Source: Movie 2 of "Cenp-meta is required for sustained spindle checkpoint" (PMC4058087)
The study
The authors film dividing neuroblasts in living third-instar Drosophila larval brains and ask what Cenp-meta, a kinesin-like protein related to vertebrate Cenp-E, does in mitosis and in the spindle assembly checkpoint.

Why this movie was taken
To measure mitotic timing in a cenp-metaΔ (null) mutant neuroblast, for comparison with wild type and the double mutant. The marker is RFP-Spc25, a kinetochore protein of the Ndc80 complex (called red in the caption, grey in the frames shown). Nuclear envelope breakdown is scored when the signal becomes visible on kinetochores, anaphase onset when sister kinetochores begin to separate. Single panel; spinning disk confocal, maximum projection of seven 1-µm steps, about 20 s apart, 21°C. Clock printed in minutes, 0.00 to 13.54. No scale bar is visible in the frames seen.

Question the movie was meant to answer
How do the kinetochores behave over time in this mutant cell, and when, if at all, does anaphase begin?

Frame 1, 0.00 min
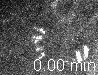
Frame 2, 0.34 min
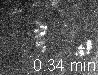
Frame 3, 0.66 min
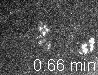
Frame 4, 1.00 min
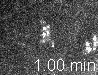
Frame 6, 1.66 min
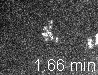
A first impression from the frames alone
One kinetochore group stays off the plate for about eight minutes while the other kinetochores form paired rows. Seen: the lower group can be followed nearly continuously from 0.00 to about 3 min, then recurs as a faint signal at a similar offset to about 8.26 min. It stays off the array, largely along the axis between the two rows, while most kinetochores gather and the upper outlier closes in. Known: human cells lacking CENP-E leave a few chromosomes near the poles while most congress. Inference: a pole-side chromosome in this fly neuroblast cannot congress promptly without Cenp-meta, although most can. The interest is that the defect looks selective for one group rather than general. Faintness and gaps after 4 min mean its identity is inferred, and no pole is marked.

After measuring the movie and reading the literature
One chromosome stays off the plate for minutes
In one filmed fly brain stem cell lacking the motor protein Cenp-meta, a small group of chromosome attachment sites stays to one side of the others for at least eight minutes, a kind of delay that the paper already reports in general terms.

Untested first: nothing in this movie marks a pole, the DNA or the third dimension, and there is no rescue. Cause and mechanism are therefore inferred, from one Spc25-marked cell per genotype.

The filmed cell is a cenp-meta null neuroblast, Movie 2: its frames match Fig. 2C. The first reader saw a small lower kinetochore group off the array from 0 to about 8.3 min, with gaps after 4 min. The pixels support this better than the reader could know. A separate lower-right spot is found in 19 of 20 frames 7-26, with a mean offset near (12.5, 4.6) px and scatter under 2 px. It beats every control position around the array in 15 of 15 frames 12-26, though not in frames 4, 8, 10 and 11. Random positions elsewhere almost never match it in frames 13-26. Earlier it can be followed as the lower end of the initial column. It carries roughly one chromosome's share of signal. A stricter detector finds it in 13 of those 20 frames.

The wild-type Spc25 cell shows outliers until 1.98 min and none in the next 20 frames by that stricter detector. By eye, 2 of 2 other null movies hold a lasting off-plate group: in Movie 8 it keeps BubR1 into anaphase, in Movie 11 it sits beside a cyclin B spot until about 13.5 min.

Delayed congression of one chromosome is the best reading. The interpretation goes further than the data in three ways. The spot is only about 1.5 um beyond the nearer row, so 'near the pole' is not shown. A second, upper outlier took about 4 min to close in, so selectivity for one group is not shown. And dependence on Cenp-meta is not tested.

What becomes of the spot is unsettled. In frames 28-29 it looks like a tail of the array, but separate peaks remain near frames 30 and 32, and the gap-filling measurement is not specific. I do not claim that it joined the plate.

The source paper already reports the phenomenon: prolonged prometaphase, unaligned polar chromosomes with Mad2 and BubR1, and a few mono-oriented kinetochores. Fig. 2C shows this cell's outliers at 3.0 and 8.0 min without comment. In human cells, late but eventual congression without CENP-E is established. The finding is real and ordinary; only the track itself is new.

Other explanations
1. Successive different chromosomes at the same place (about 10%). For: weak single-frame signal (lowest z 3.6) and one frame without a separate peak. Against: nearly constant offset, no visible exchange with the array.
2. Plate end seen obliquely (about 7%). For: maximum projection; frames 28-29 look like an extension of the array. Against: a trough between spot and row in frames 7-26.
3. Normal slow congression, not a mutant effect (about 5%). For: one wild-type Spc25 cell only, and its early outliers look alike. Against: those are gone after 1.98 min.
4. Material from a neighbouring cell (about 2%). For: other cells cross the field. Against: the bright neighbour leaves by about frame 10 while the spot keeps its offset.
5. Noise or bleaching artefact (under 1%). Against: random-position test.

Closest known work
Nearest, opened: PMC4058087 (source). Same mutant, cell type and cell; reports prolonged prometaphase and a few unaligned polar chromosomes. What is left as new is only the measured track of one spot in one cell.
PMC12540835 (opened, passages): human cells; polar chromosomes still congress without CENP-E but markedly late. Same behaviour, other organism.
PMC7475649 (review, opened, passages): most chromosomes align without the motor, a subset of polar ones need it; loss of fly CENP-meta causes misalignment and arrest.
PMC11827601 (opened, passages): CENP-E dependence and kinetochore size; nothing on this fly phenotype in those passages.
PMC6406671 (not opened, abstract only): CENP-E inhibition impairs alignment of a subset, especially chromosomes near the centrosome.
PMC2185570 (Yucel et al. 2000): tried, not available; known only through the source paper.

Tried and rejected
The claim that the spot joins the plate before anaphase was in my first version and is withdrawn to a weak lead, for the reasons under novel_case.
Photometry ranks the site first in frames 27-32 too, but by frames 31-32 it is measuring the near row, so those ranks are not evidence.
Single-frame segmentation lost the array late in the movie; a weighted centroid with seeds set by hand for frames 29-33 replaced it.
The zero counts in wild type mean no outlier above z 5 in a three-frame mean, not none at all. The double mutant gives outliers in 7 of 19 frames, so the detector does not respond only to congression delay.
Absolute position varies little more than the offset in x (2.1 vs 1.7 px), more in y (2.5 vs 1.3 px), so co-movement is supportive only.
Two files seen on disk could not be used as movies; one attempt failed.

